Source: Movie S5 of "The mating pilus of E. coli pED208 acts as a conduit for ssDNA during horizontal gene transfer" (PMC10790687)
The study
The authors mix donor and recipient E. coli and film them live by fluorescence microscopy, to examine what the conjugative pilus, a thin filament made by the donor, does during DNA transfer.

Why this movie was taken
It is one of several live recordings of mixed cells. Donors are DH5α (dam+) carrying the pED208 plasmid, with an added cysteine-substituted pilus subunit (TraA T116C) so that Alexa Fluor 568 maleimide can label it. Red: labelled donor cells and pili. Recipients are dam-deficient MG1655 making SeqA-YFP (green), which is weak and diffuse until it binds hemimethylated DNA from a donor, when it forms bright spots. One wide field, red and green overlaid, 6 frames, imaged at 23°C with a 100× oil objective; frame interval not given. Scale bar 5 µm. Two yellow arrowheads, added by the authors, mark places of interest; the caption mentions only one yellow arrow, so it is unsure which it means.

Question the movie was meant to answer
Where is the red donor label found relative to the green recipient cells, and does this change over time?

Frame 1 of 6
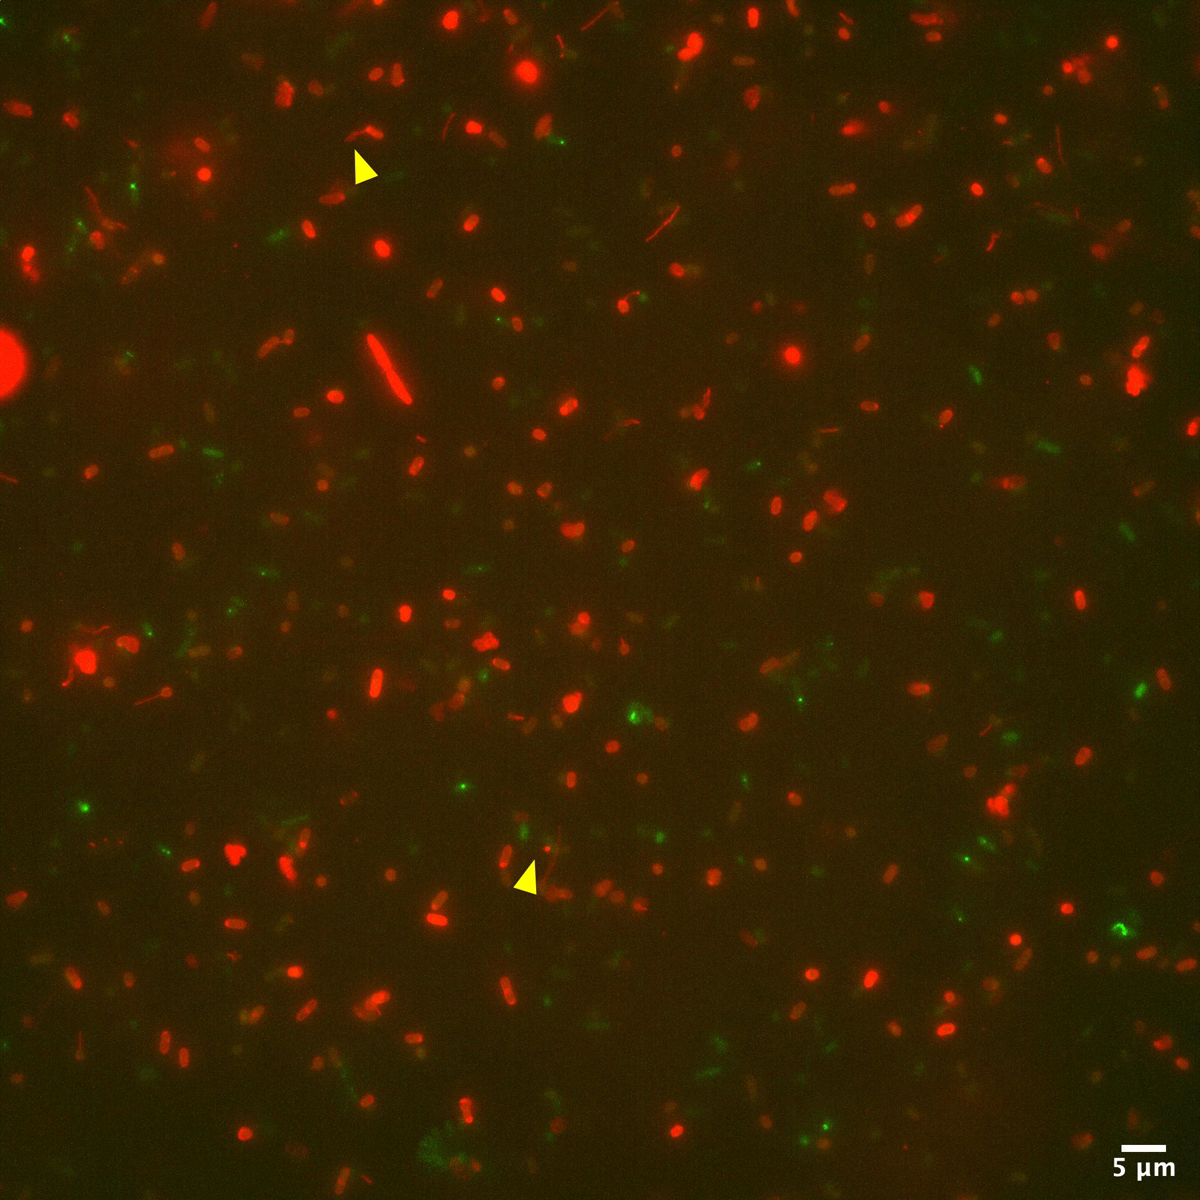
Two *E. coli* populations share this field, and conjugation is already under way or has recently happened between some of them. Donors carry pED208, an F-like plasmid whose type IV secretion machine assembles TraA pilin, stored in the inner membrane, into a thin pilus. In F systems, pili extend, contact recipients and retract, drawing cells together; single-stranded plasmid DNA then enters the recipient. Because donors methylate DNA and recipients cannot, the newly synthesised complementary strand stays unmethylated, and SeqA-YFP gathers on the hemimethylated duplex.

Maleimide labels many donor bodies, often along their outlines, and several carry straight or curved filaments a few micrometres long, consistent with extended pili. The most intensely filled cells are probably permeable or dead, with dye reaching internal thiols. Most recipients show faint, diffuse SeqA-YFP, but some hold compact foci, suggesting they have already received DNA, though one frame cannot date the transfer. Several of these lie away from any donor body, so cells may have separated after transfer, or an unseen pilus may link them.

Near the lower arrowhead, a faint filament rises from a donor group, and a compact spot of donor label lies beside it, close to a dim recipient. Whether that spot is a pilus fragment, and whether it touches a recipient, is what later frames must test.

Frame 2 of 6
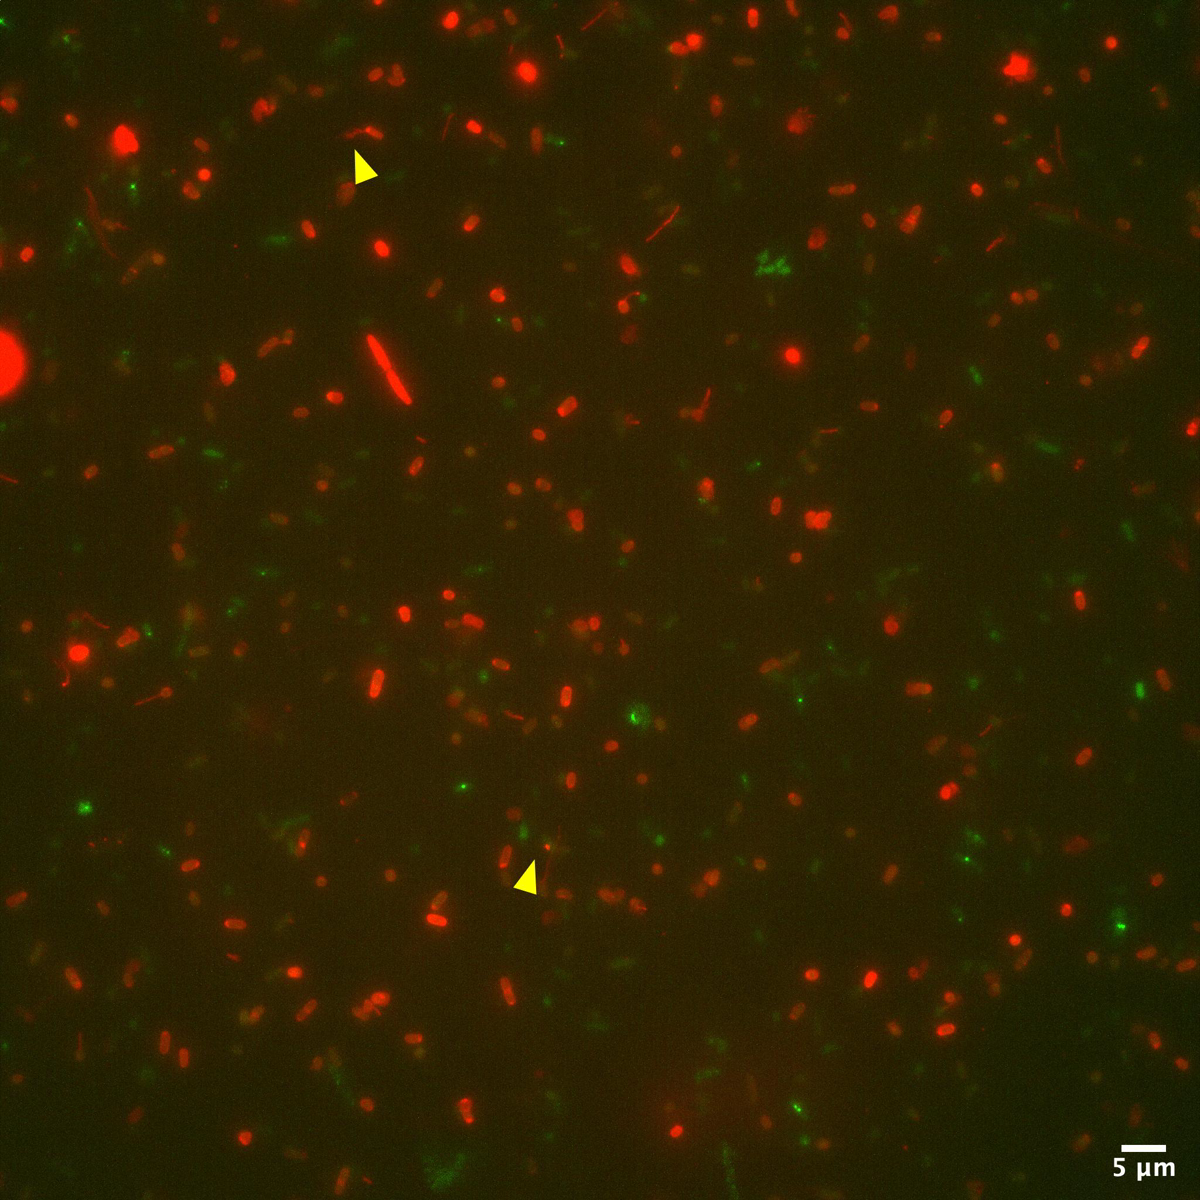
The mixed population is still largely anchored, while loose cells and clumps drift in and out. Most donors and SeqA foci keep their places, including foci far from any donor body, so those recipients hold their hemimethylated DNA stably; I see no clear new transfer.

The pili behave more like persistent structures than rapidly retracting ones. The filament at the upper arrowhead remains beside its donor, slightly more bent. Near the upper left, a bright donor body has gone, yet long filaments remain next to a recipient with a SeqA focus. The pili may have detached and stuck to the glass or neighbouring cells, although the departed donor may never have owned them.

At the lower arrowhead, the donor group has partly dispersed, but the filament and compact spot persist. The spot dims no more than anchored donors do as their dye bleaches, so it has not visibly lost pilin. It has moved about 0.2 µm and overlaps the dim recipient slightly more, which would fit donor pilin on or beside that cell. Overlay alone cannot separate attachment from overlap in depth, and the unknown frame interval rules out retraction rates.

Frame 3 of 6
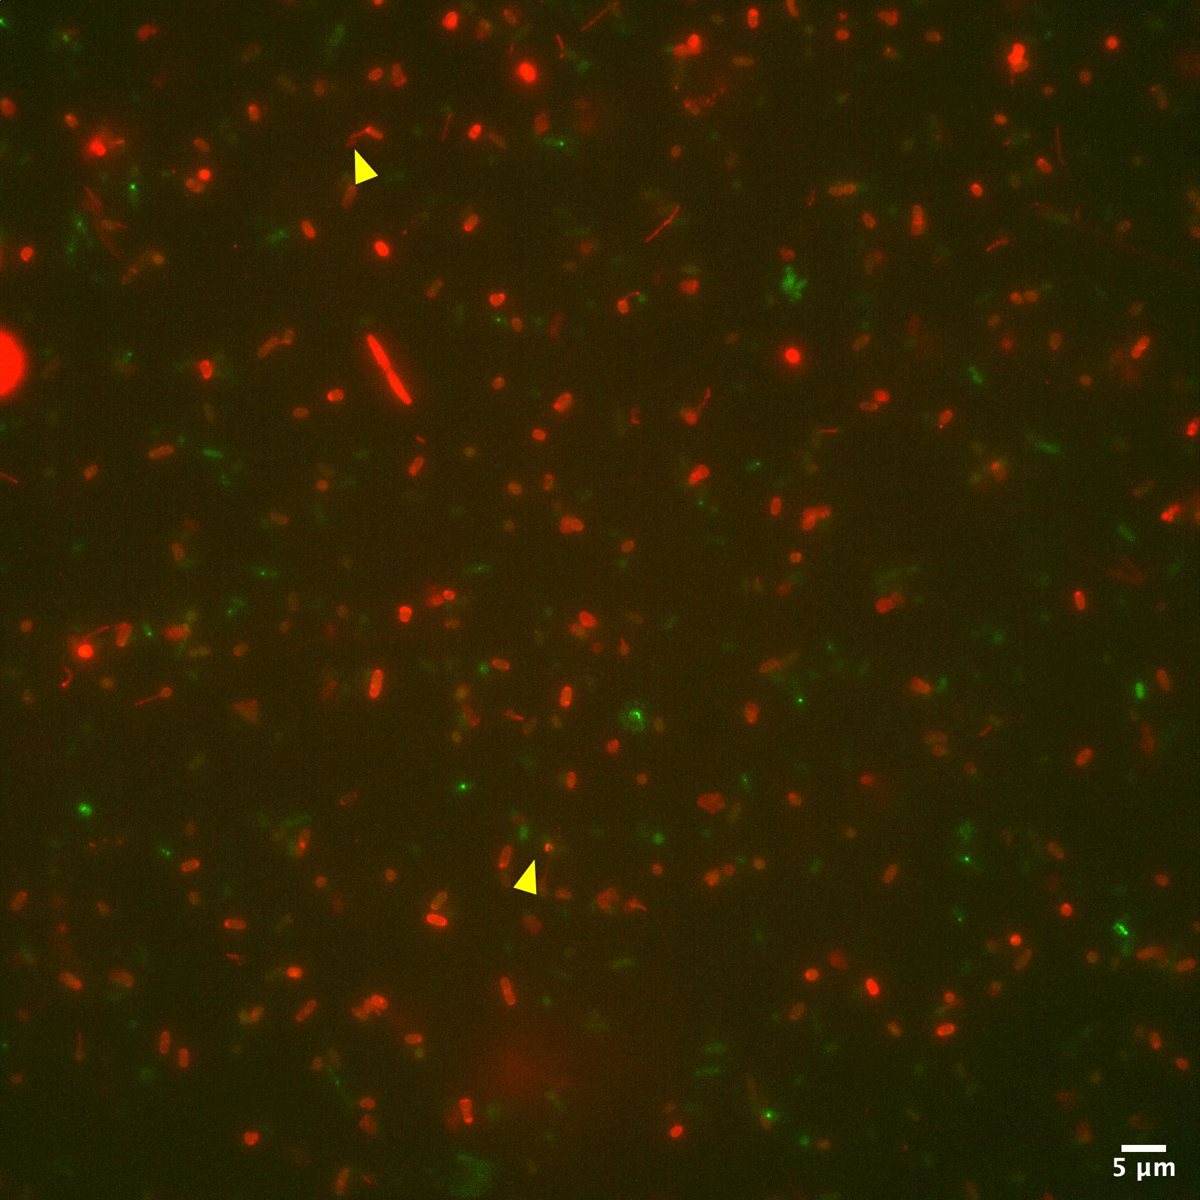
At the lower arrowhead, the compact spot of donor label stays where it was, overlapping the edge of the dim recipient, and the faint donor filament persists too, running from a dim cell below, past the spot and on beyond the recipient. The filament's far end is fainter, probably tilted out of focus, but it has not visibly shortened. Pilin held at the recipient or the glass would explain a spot that keeps its place, and because the filament continues past it, the spot need not be that filament's tip.

The pilus at the upper arrowhead stays joined to its donor's end while its outer part swings to a new angle, so it is tethered at its base but flexible, and probably moved by thermal motion or flow. Most other filaments keep their length and position, so retraction is not widespread here.

Toward the bottom of the field, a recipient with a SeqA focus now lies against an anchored donor that stood alone before. A similar recipient lay about 4 µm away in the previous frame, so it probably arrived already carrying its focus. A pilus could have held or drawn it in, but none is visible. Many anchored recipients keep their foci, with no clear new transfer.

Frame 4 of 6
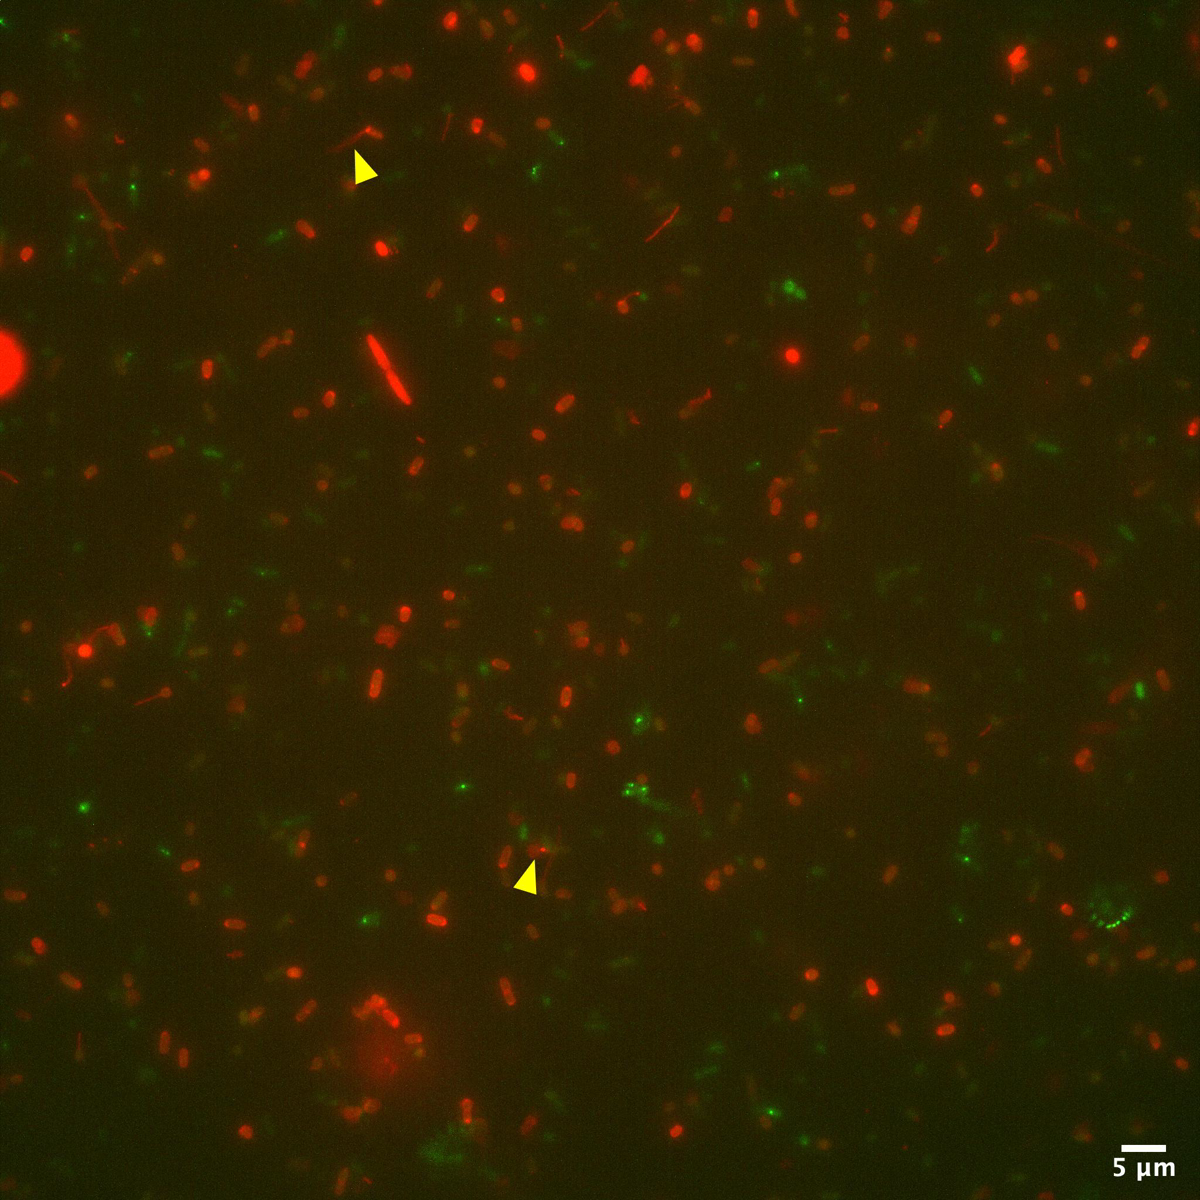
The compact pilin spot outlasts changes among its neighbours: a donor body now lies against one side of it, where none was distinct before, and the spot has shifted by about 0.6 µm, still beside the dim recipient, which barely moved. That favours a loose tether over a spot stuck flat to the glass, and the newcomer could be a donor bound through it. The faint filament still passes on the other side of the spot.

The pilus at the upper arrowhead stays attached to its donor and now shows about 6 µm of its length, up from nearly 4 µm. It is dimmer along its length, and its total label rose far less than its visible length, so it has probably swung from a tilt into the focal plane; growth is possible but less likely. Near the upper left, a dim donor-labelled body now sits at the end of the longest filament, and could be held there by it.

Recipients with SeqA-YFP foci newly appear in two places, but whole cells probably drifted in, so they do not show fresh transfer. The arc of dots in one loose clump may be a focus smeared by movement rather than many DNA sites.

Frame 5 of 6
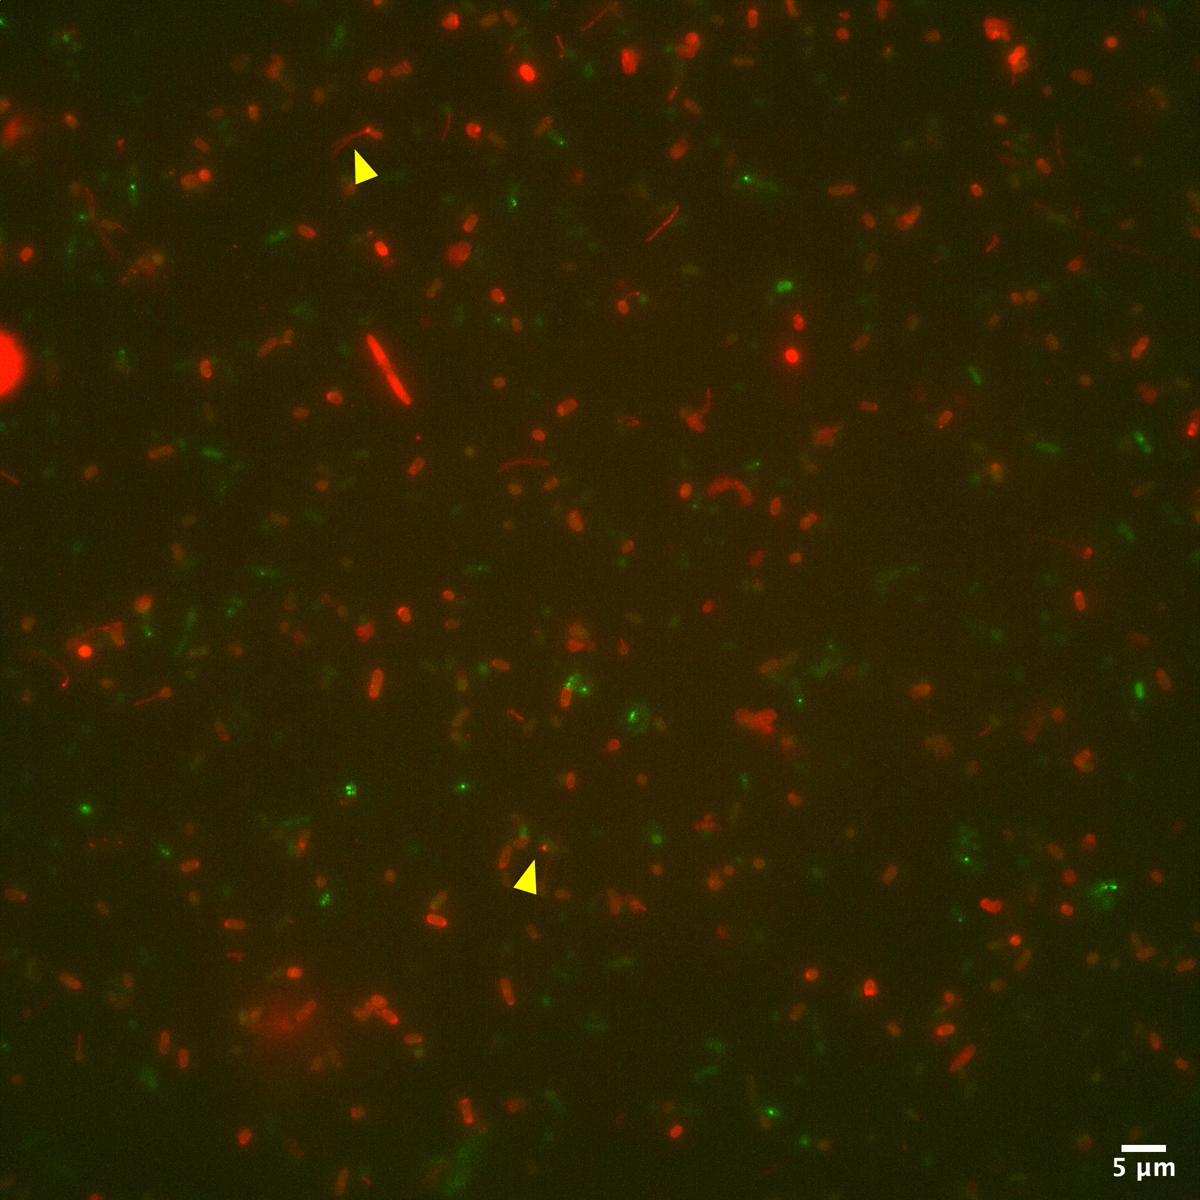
The compact pilin spot at the lower arrowhead stays beside the dim recipient while the donor body that lay against it is gone from that side; a similar body, centred between 2 and 3 µm from the spot, now abuts the brighter recipient nearby and may be the same cell. This weakens my suggestion that this donor was bound through the spot. Pilin loosely held at the recipient or the glass still fits best. The faint filament also persists, but it runs past the spot and beyond the recipient, so the spot is probably not its tip.

The pilus at the upper arrowhead bends into a smoother arc of about 6 µm without shortening, supporting a flexible, base-tethered filament that is not retracting. Mid-field, an arched filament about 6 µm long has newly appeared with no evident donor at either end, possibly a shed pilus that drifted in.

A recipient clump with several SeqA-YFP foci now abuts an anchored donor that stood alone before, but it probably drifted there carrying its foci. The earlier arc of dots is now a compact cluster, supporting motion smear. Anchored recipients elsewhere keep their foci, with no clear fresh transfer.

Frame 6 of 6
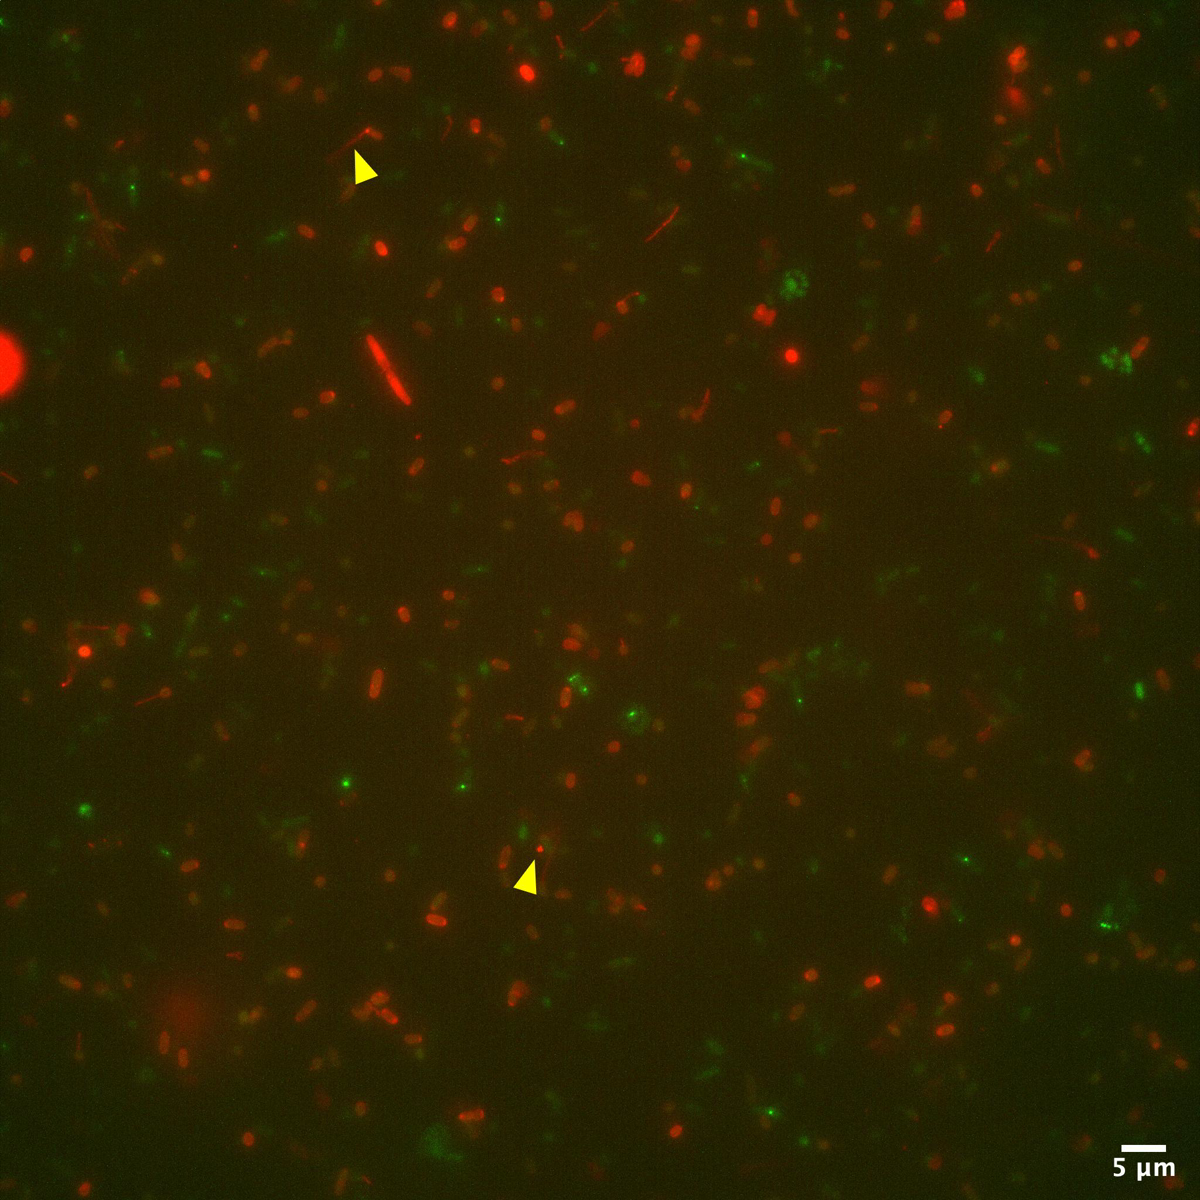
The pilin spot at the lower arrowhead remains through the last frame but has moved again, by about 0.5 µm, to its farthest from the dim recipient's centre, roughly 1 µm; a blurred donor-labelled body now overlaps that recipient. The faint filament beside it also remains. Together the frames favour a fragment or end of donor pilus loosely tethered at the recipient or to something near it; they do not show its delivery, uptake or detachment. Anchored donors have faded to about half their first brightness as the dye bleached, so fainter donor bodies here do not mean lost pilin. The spot itself has not faded.

The pilus at the upper arrowhead straightens while staying joined to its donor, still at least 6 µm long, and another filament near mid-field changes from an arc to a kinked shape. Both fit flexible filaments moved by flow or thermal motion, without clear retraction.

One recipient cluster with several SeqA-YFP foci now shows a single bright focus, while rings of dots appear elsewhere. These were probably one or few foci recorded repeatedly as loose cells moved during acquisition, so my earlier reading of multiple foci in clumps is unsafe. Anchored recipients mostly keep their foci, and no new transfer is clear.

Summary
Donor *E. coli* assemble TraA pilin into conjugative pili, which in F-like systems contact recipients before single-stranded plasmid DNA is transferred. The recipients lack Dam, so DNA copied after transfer stays hemimethylated and SeqA-YFP gathers on it as foci. Only frame numbers are available, so I can give order but not rates. In frame 1, labelled donors already carry pili and some recipients already have foci, so those transfers probably came earlier. From frames 1 to 6, more than half of the foci keep their positions throughout; lasting new ones came with cells that moved in, some of which settled against anchored donors, so I saw no clear new transfer. The pilus at the upper arrowhead stays joined to its donor but bends, shows about 6 µm of its length from frame 4, up from 3 to 4 µm at first, and straightens in frame 6. At the lower arrowhead, a compact spot of pilin label stays beside a dim recipient while donors come and go, and a faint filament runs past it in every frame. Most anchored filaments persist without clear retraction, while loose cells and clumps move or turn. Anchored donors fade to about half their brightness, which is dye bleaching rather than loss of pilin.

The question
This movie answers partly. Donor label lies mostly in donor bodies and pili, away from recipients, but some lies against recipients. The steadiest case is a donor above mid-field whose short curved pilus ends at a recipient in all six frames. The spot at the lower arrowhead is also seen beside a dim recipient from frame 1 to frame 6. Donors around it change, most clearly in frames 2, 4 and 5, so it probably is not carried by a neighbouring donor body. It wanders by nearly 1 µm, more than most compact donor-label spots elsewhere, which suggests a loose tether rather than firm attachment to glass or cell. Few of those other spots have recipient signal around them, so donor label is not generally gathered on recipients. The spot fits pilin held at a recipient, or a pilus seen end-on; in another movie of this study, spots of donor label lengthen into filaments. Overlap in depth remains possible. Its arrival was not caught, so the movie shows persistence and not delivery, uptake or detachment.

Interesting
1. A filament about 6 µm long lies mid-field in frame 5, absent in frame 4, with no evident donor at either end; by frame 6 it is kinked. It may be a shed pilus that drifted in. I am moderately confident, though a faint donor could be missed. Labelling donor membranes and counting free filaments with and without shear would test this.

2. A donor above mid-field keeps a short curved filament whose bright tip lies at the edge of a nearby recipient throughout, yet that recipient gains no SeqA focus. It may be a mating link that does not retract and had not yet produced a focus. I am fairly sure the arrangement is stable, but confidence in a working link is low, because contact is unproven. Confocal imaging, gentle flow and pilus-blocking phage could test it.

3. One recipient clump toward the lower right stays within about 5 µm of its start while its foci change from a crescent to a spot, an arc of dots and a short arc. It may be tethered and pivoting. I am fairly sure it moves, but not what holds it or drives it. Faster imaging with non-flagellated recipients and pilus-deficient donors would separate flagellar, thermal and pilus effects.

